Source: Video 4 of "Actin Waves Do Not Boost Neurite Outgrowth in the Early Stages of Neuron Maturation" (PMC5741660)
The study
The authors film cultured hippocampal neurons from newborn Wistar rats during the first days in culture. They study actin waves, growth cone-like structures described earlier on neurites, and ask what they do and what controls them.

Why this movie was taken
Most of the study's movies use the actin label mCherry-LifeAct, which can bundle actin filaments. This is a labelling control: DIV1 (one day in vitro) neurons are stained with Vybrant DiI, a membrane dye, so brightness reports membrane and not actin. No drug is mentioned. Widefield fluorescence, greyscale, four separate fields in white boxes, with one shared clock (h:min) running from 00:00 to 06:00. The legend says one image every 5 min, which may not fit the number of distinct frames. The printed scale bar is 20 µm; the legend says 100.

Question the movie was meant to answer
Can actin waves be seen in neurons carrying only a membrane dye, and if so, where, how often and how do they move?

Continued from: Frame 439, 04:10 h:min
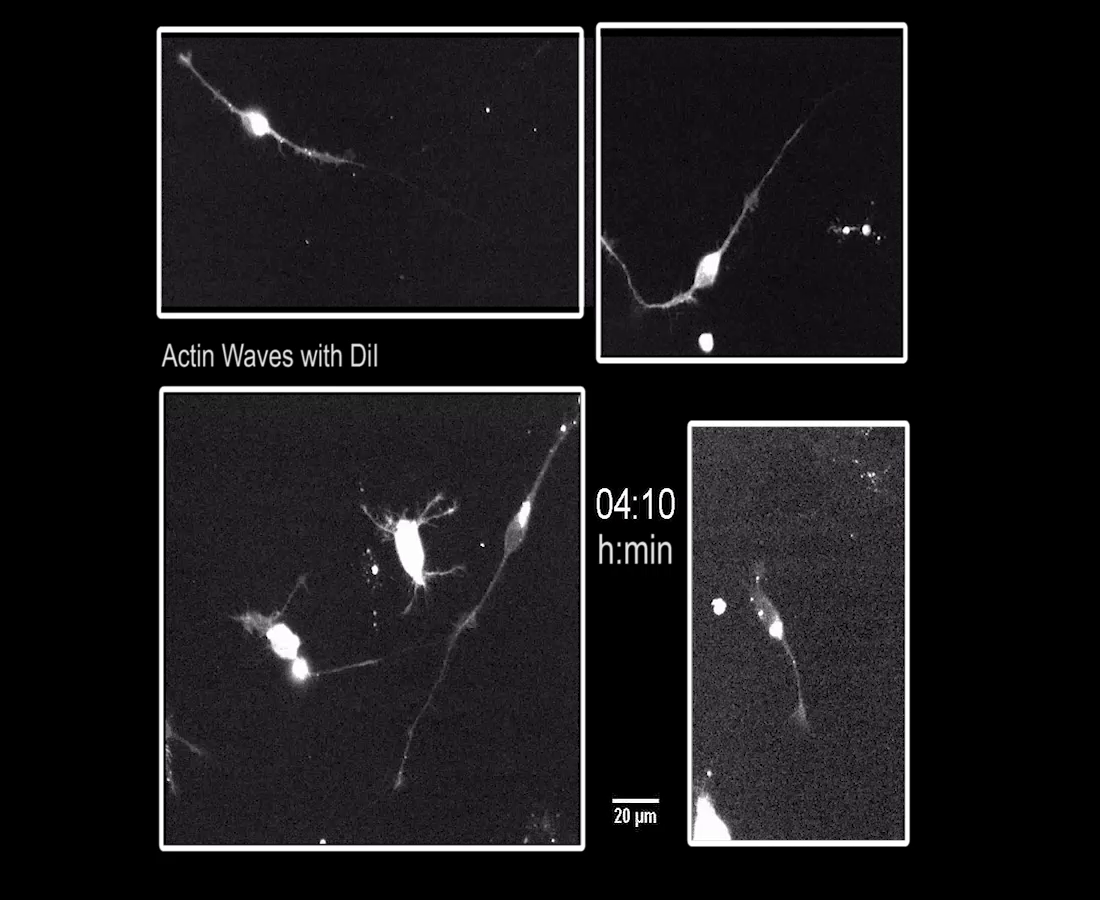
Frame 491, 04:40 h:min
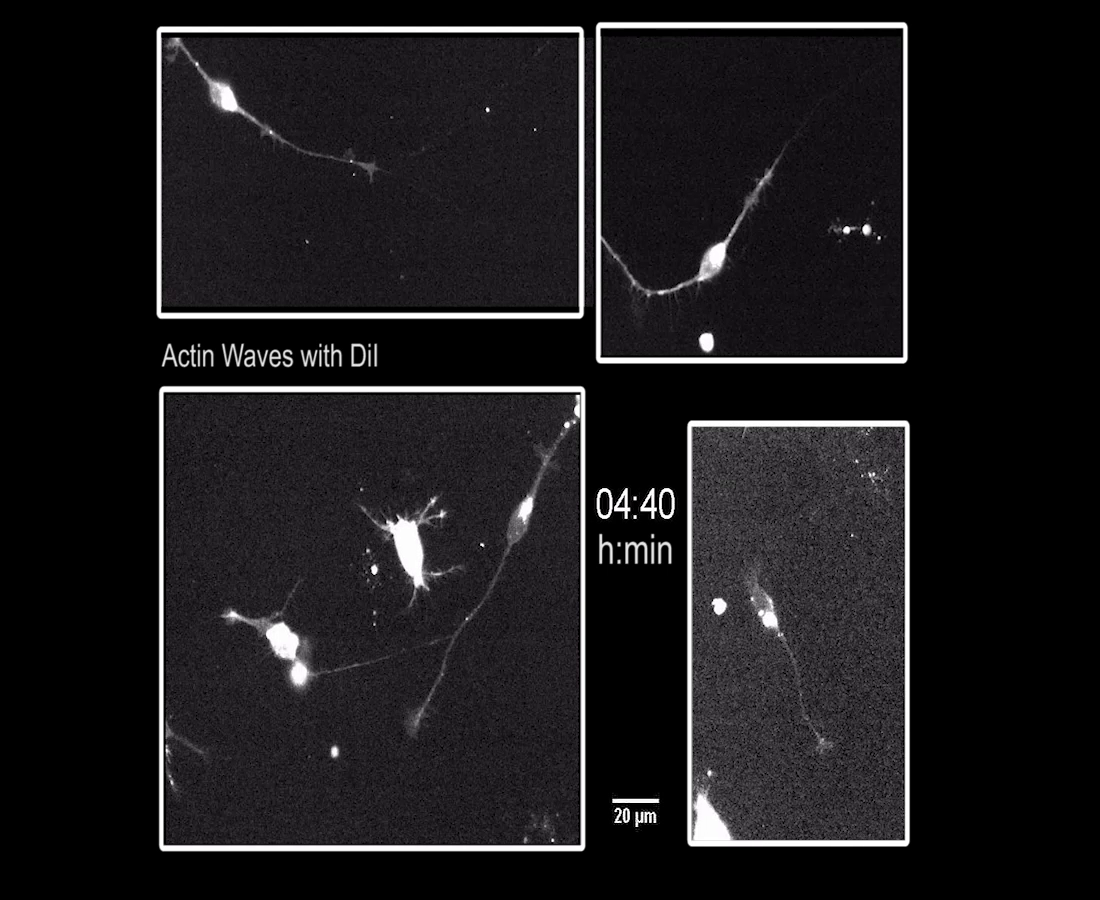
Two waves arrived at neurite ends with different results. On the lower left crossing neuron, the wave ran about 50 µm from the crossing at roughly 1.7 µm/min while the tip withdrew about 28 µm to meet it by 04:30–04:35, leaving a broad growth cone. A fresh widening appeared on its ascending neurite by 04:35 and moved about 8 µm outward in 5 min, probably another wave.

In the upper left neuron, the wave met the withdrawn tip by 04:15 as a terminal fan, advanced about 13 µm by 04:30, then stalled. Its soma moved about 17 µm the other way, so the shaft stretched between them, perhaps pulled by the opposite growth cone; new spikes near the soma are only a candidate.

The upper right neuron opened a fringed widening beside its soma on the long neurite by 04:15. It moved about 25 µm outward at roughly 1 µm/min and ran straight through the fixed swelling, which kept its place behind it. The retracting end had thinned back toward this wave.

The left neuron's wave gained another 5 µm or so by 04:20, then dimmed and its thicker shaft shrank back, leaving a faint thread towards its neighbour. The lower right growth cone gained about 17 µm without a visible new wave.

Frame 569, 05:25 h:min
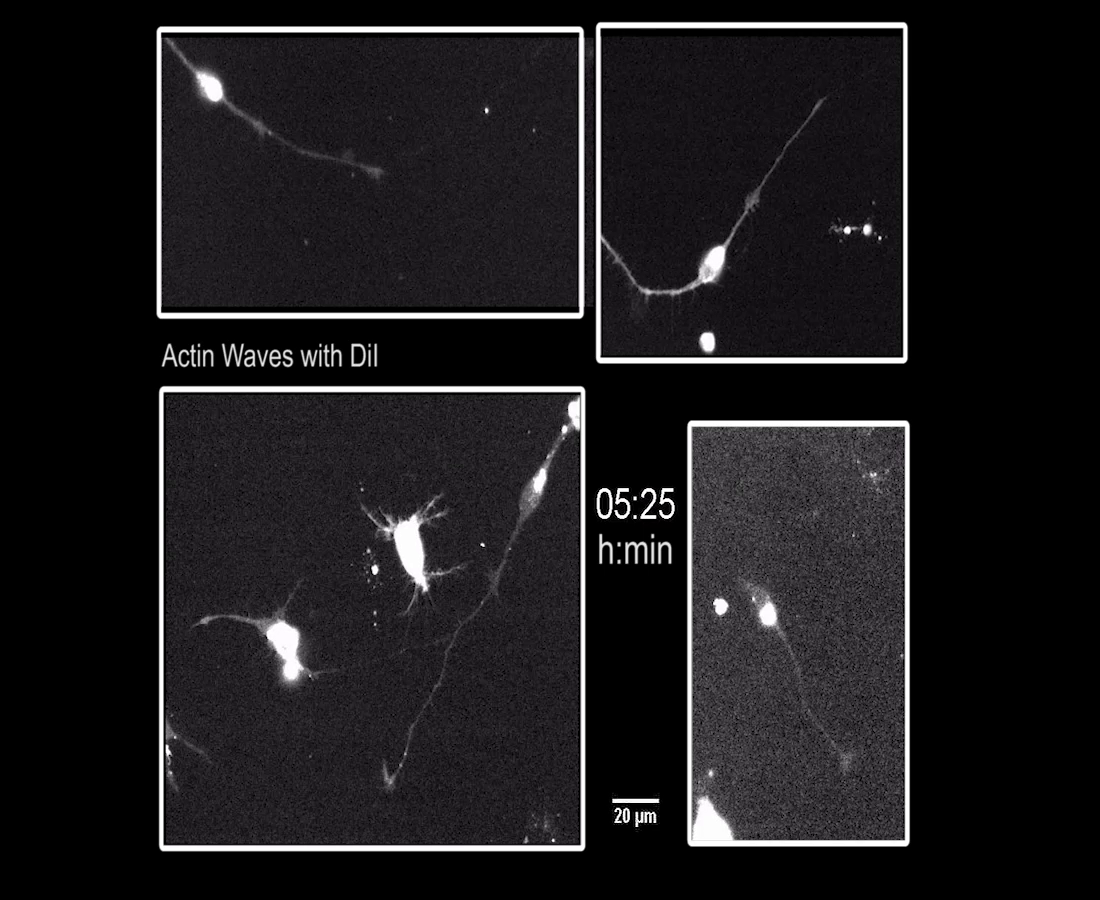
Somata are now following waves on either side of them. In the upper left neuron, the candidate near the soma proved real: by 04:55 it was a broad fringed widening moving outward, and the soma shifted about 10 µm after it by 05:05. It met the withdrawing tip by about 05:15, and the rebuilt fan then advanced again. Meanwhile a fringed widening appeared on the opposite neurite by 05:00, and after 05:05 the soma reversed, moving about 18 µm by 05:25. Traction at each wave could explain this, though tip tension could contribute. Behind the merged fan, another wave left the soma around 05:20.

In the upper right neuron, the wave that had passed through the swelling became the neurite's end, and its fan advanced about 40 µm (0.9 µm/min, fastest at first). The swelling remains fixed behind it, so it is not itself a travelling wave.

The lower left crossing neuron's rebuilt growth cone gained about 24 µm by 05:10, then stalled and forked. Its ascending wave faded near the field edge, and by 05:15 another widening was descending. The left neuron's thin process faded to a spiked stub as its opposite process gained about 13 µm. The lower right growth cone advanced about 11 µm.

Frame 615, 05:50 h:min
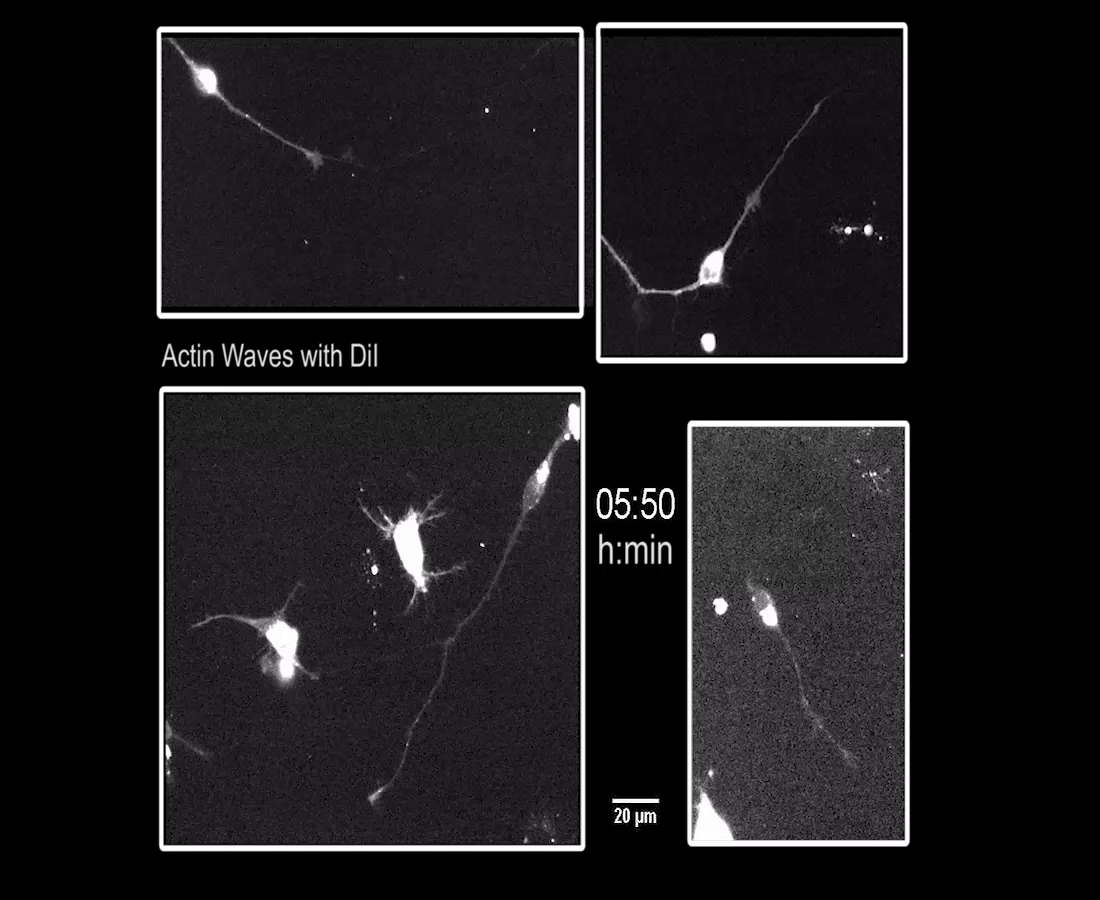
The upper left neuron again pairs an outgoing wave with a withdrawing tip. Its wave ran about 27 µm outward (1.1 µm/min), and the tip held until 05:35. It then drew back roughly 30 µm by 05:45, so the spiky fan now ends the neurite with only a faint thread beyond. The soma slipped another 4 µm away from this wave, so local traction does not always bring the soma along; pull from the opposite neurite may be stronger.

On the lower left crossing neuron, the wave probably reached the crossing by 05:40 (about 2 µm/min) and has stayed there. Adhesion may hold it, although a kink in a taut shaft would look similar. The distant cone lost its fork and gained about 8 µm before any wave arrived.

In the lower right neuron, fringes opened partway along the lower neurite by 05:40 and spread about 5 µm outward, probably a wave, as the cone ahead narrowed. The upper right fan's advance has ended: its tip stalled as a thin point, and the swelling stayed fixed.

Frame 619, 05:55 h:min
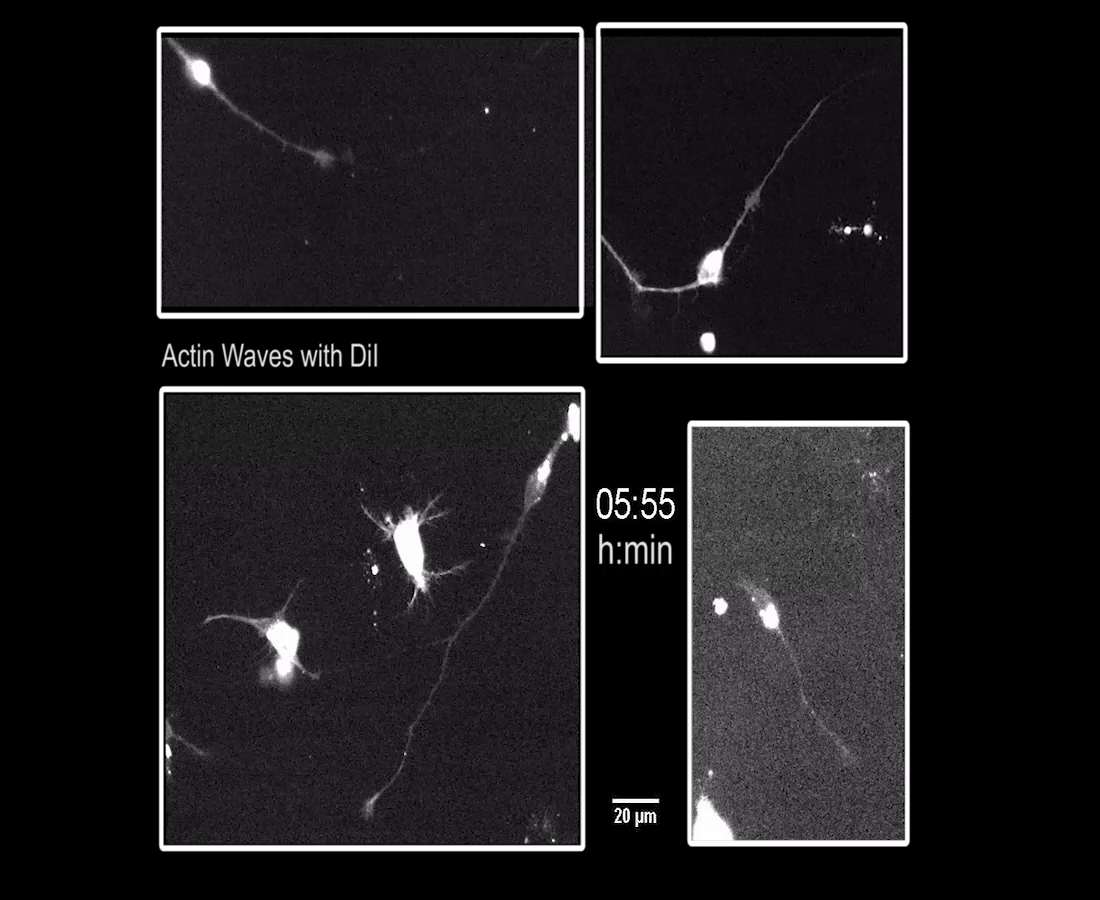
The upper left neuron is being stretched between opposing pulls. Its wave, now the neurite's end, advanced about 4 µm while the soma slid about 4 µm the other way, so the shaft between them lengthened by roughly 8 µm. This strengthens the idea that the opposite neurite outpulls local traction.

On the lower left crossing neuron, the growth cone gained another 6 µm or so. The widening at the crossing flattened and the bend there eased, which fits release of an adhesion or loss of the wave, but no wave emerged beyond it. The left neuron's process withdrew about 5 µm.

In the lower right neuron, the mid-shaft fringes disappeared while the held tip looks broader. Arrival would need about 3 µm/min, faster than the other waves, so fading or softer focus is equally likely. Its upper veil swung sideways by about 5 µm.

The upper right swelling remains fixed; a faint thread now runs farther past the tip, either new extension or one newly visible.

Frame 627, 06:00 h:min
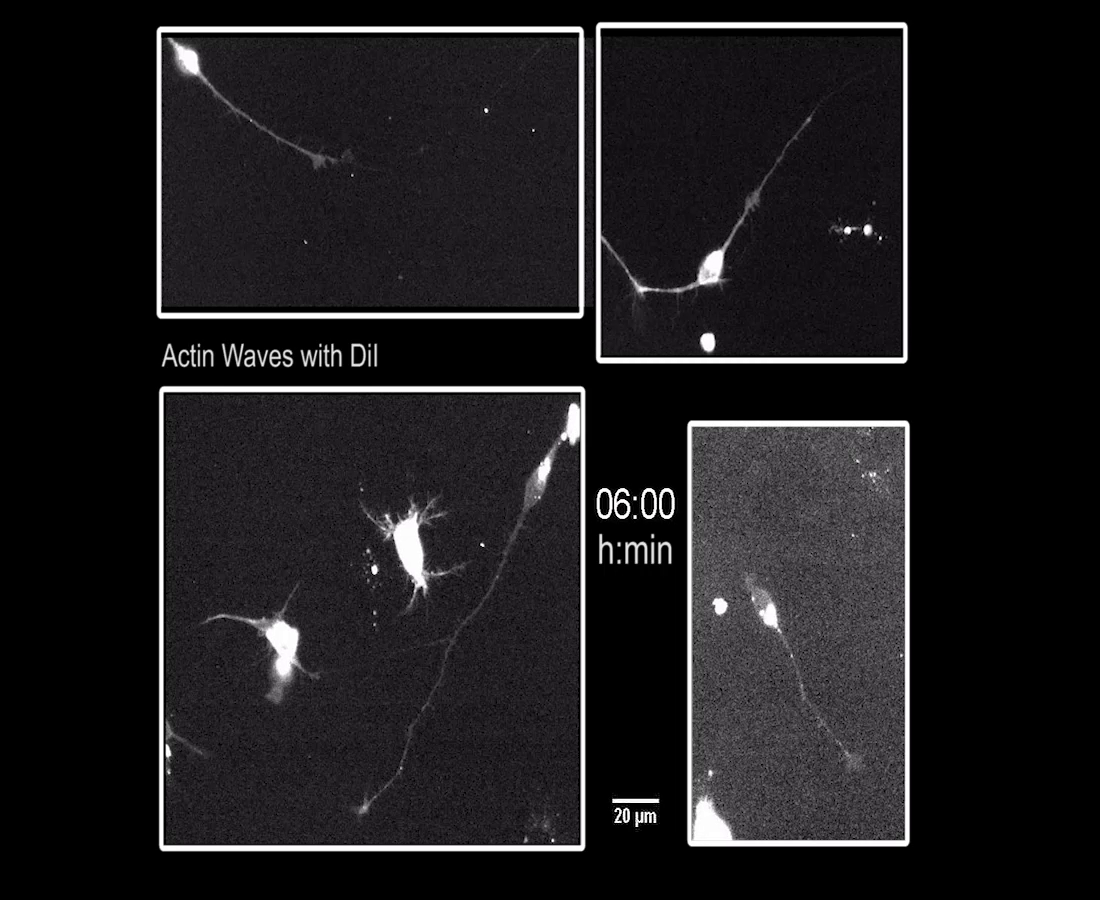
The lower right neuron's lower growth cone has opened into a fan and advanced about 5 µm. This tilts the question left at 05:55 towards the mid-shaft wave having arrived, though sharper focus exaggerates the broadening and a cone can recover by itself.

In the upper left neuron, the soma slid about 8 µm further away while the terminal fan held or slipped back about 2 µm. The neurite between them lengthened mostly by stretching, so the opposite pull still dominates. The upper right neuron's tip thickening drew back about 8 µm along its faint thread as the swelling stayed fixed, and spikes opened beside its soma, perhaps a new wave. The left neuron's veil lengthened about 7 µm below its soma, another candidate.

Over six hours, membrane-labelled neurons repeatedly launched fringed widenings near somata that mostly travelled outward at about 1–1.7 µm/min. Waves therefore do not require LifeAct, although DiI cannot show their actin or whether LifeAct changes their frequency.

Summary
Young hippocampal neurons kept sending fringed, growth cone-like widenings out from the soma, on either neurite and sometimes on both. Actin polymerisation probably drives them, since they carry veils and spikes, but DiI shows only membrane. An early fan in the upper right neuron reached its tip by 00:10. Later waves left near somata, for example on that neuron's long neurite (00:35 to 01:10, from 02:45 and from 04:15) and its short neurite (02:00 to 02:30).

Tips often withdrew before a wave arrived, and the merged growth cone then often advanced. On the lower left crossing neuron, five waves in turn descended one neurite. The one launched by 02:05 met a withdrawing tip around 03:00. Another starting by 03:40 met a retracting tip around 04:30, and the cone then gained about 24 µm by 05:10. Other waves faded, stalled or ended without extension. Somata also moved, most strikingly in the upper left neuron, which was stretched away from its own terminal fan by 06:00. Outgrowth here looks intermittent, with waves intermittently renewing the tip while tension probably redistributes length across the cell.

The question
Yes: travelling growth cone-like waves occur without LifeAct. The movie answers this clearly for occurrence and movement, and partly for frequency and actin content. They arise mostly beside somata, on long and short neurites in all four fields, and move outward mostly at 1–1.7 µm/min (range about 0.5–2) by the printed bar. That bar is plausible, because the legend's 100 µm would make these somata some 70 µm long. Good examples are the upper right neuron at 00:35–01:10 and 02:00–02:15, and the crossing neuron at 02:05–03:00 and 03:40–04:30. The best-followed neurites launched from about three (upper right, long) to about nine (upper left, long, including brief ones) in six hours, or roughly 0.5–1.5 per hour. Earlier work with a different actin label reported 1–2 per hour at 2–3 µm/min (PMC4805541), so the frequency is similar and the speed somewhat lower, though one image every 5 min could miss short waves. Without LifeAct-labelled cells alongside, any effect on frequency or speed remains untested.

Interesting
First, somata travelled far: the upper left one by roughly 95 µm and the crossing neuron's by about 50 µm, often toward an active neurite. Growth cones and waves may pull the cell body. The movement is certain, the cause moderately likely. Traction force microscopy, or laser cutting of one neurite, would test it.

Second, tips often withdrew while a wave approached, as reported before on patterned substrates (PMC5372798), although two tips held: the upper right short neurite's at 02:00–02:15 and the crossing neuron's at 03:05–03:35. Shared shaft tension or competition for material could link them. I am moderately sure of the pattern but not of causation. Tracking many neurites against wave-free periods, with and without blebbistatin, would help.

Third, some widenings stayed fixed on the substrate while waves passed them. The upper right swelling kept its place from about 02:30 to 06:00, and a wave that left the soma by 04:15 ran through it. On the upper left neuron, a small tuft stayed put from about 00:50 to 06:00 as the soma moved some 70 µm away. Local adhesion could anchor such remnants, and a single frame could mistake them for waves. This is tentative, since a nascent branch would look similar. Paxillin imaging with an actin label, on patterned laminin, would distinguish these.

